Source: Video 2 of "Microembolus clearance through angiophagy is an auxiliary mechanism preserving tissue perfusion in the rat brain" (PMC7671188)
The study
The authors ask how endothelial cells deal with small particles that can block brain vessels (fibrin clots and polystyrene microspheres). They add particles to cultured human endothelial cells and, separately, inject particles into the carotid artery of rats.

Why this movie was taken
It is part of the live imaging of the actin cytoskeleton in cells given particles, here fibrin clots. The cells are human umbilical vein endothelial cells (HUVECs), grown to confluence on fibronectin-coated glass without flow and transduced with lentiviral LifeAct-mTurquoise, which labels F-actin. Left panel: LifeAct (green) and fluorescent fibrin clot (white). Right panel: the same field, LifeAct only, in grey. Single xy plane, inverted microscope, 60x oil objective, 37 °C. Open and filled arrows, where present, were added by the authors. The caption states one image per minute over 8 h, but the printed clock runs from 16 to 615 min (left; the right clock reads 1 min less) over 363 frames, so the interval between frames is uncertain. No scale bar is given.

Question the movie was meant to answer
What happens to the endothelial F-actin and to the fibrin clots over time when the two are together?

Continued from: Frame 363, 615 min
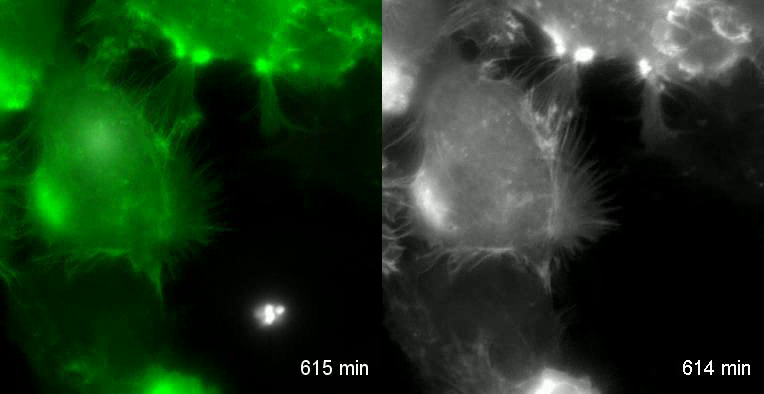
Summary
Endothelial cells use one F-actin system to grip their substrate, hold neighbours and wrap particles. In this movie (printed clock), one small clot drew an actin patch at 18 to 19 min, and another, already in an actin-poor hole, a ring at 22 to 25 min. At the large clot, actin loops appeared from about 27 min, clustered by 58 min, covered the clot by 61 min, peaked near 68 min and vanished by 73 min, most of the loss falling within one minute. The clot was left in an actin-poor patch and then moved with the cell without an evident new coat through 180 min. Meanwhile, a neighbour carrying a small clot contracted (80 to 94 min), spread again, and separated from a second bright cell that overlapped it, while gaps opened and closed. After an unrecorded interval, images from 420 min show a more open sheet, possibly another field. There, a cell carried an uncoated clot while its actin shifted between taut cables, ruffles and a border belt, until it lost most contact with the cell above by 615 min. Alternating myosin tension and branched-actin protrusion probably drove these changes.

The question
The movie answers this partly. It shows clearly that F-actin assembles locally at clots and disassembles within minutes. Afterwards a clot stays with its cell without a sustained actin coat (73 to 180 min, and again 420 to 615 min). For the large clot this sequence fits engulfment followed by coat shedding. It does not prove it, because a single plane without a membrane marker cannot separate an internal clot from one in a surface pocket; at the small clot the actin-poor hole came before the ring. Fibrin fluorescence persists to 615 min. From 420 min the clot's peak falls by about two thirds, but total light in its wide halo falls only about a fifth, so defocus explains most of the dimming. Degradation and identity across the break remain undecided.

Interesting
First, actin lasted about 2 and 4 min at two small clots but roughly 45 min at the large one. Coat lifetime may scale with particle size or completeness of wrapping, or the small ring may be a later actin flash on a clot already enclosed. Confidence is low, with single examples; sized particles, a membrane marker and fast z-stacks, with Arp2/3 inhibition, would test it.

Second, a clot-bearing cell contracted strongly, then appeared to respread at the same end (80 to 107 min). Overlap with a second bright cell makes ownership of the new foot less certain, and the cause is unknown; residual thrombin driving RhoA is a guess. Compare thrombin-inhibited clots, inert beads and no particles, with a RhoA sensor or ROCK inhibition.

Third, LifeAct rings without clot signal flared repeatedly near one cell's tip, from 472 to 496 min and from 530 to 577 min, each bright for a few minutes, with dark holes left between. They could be macropinosomes or other vesicles that regain actin, like the flashes on phagosomes in macrophages [PMC2920849]. Confidence is high that rings recur, moderate that one vesicle flares more than once, low for identity; fluorescent dextran with Rab5 and membrane markers could distinguish them.

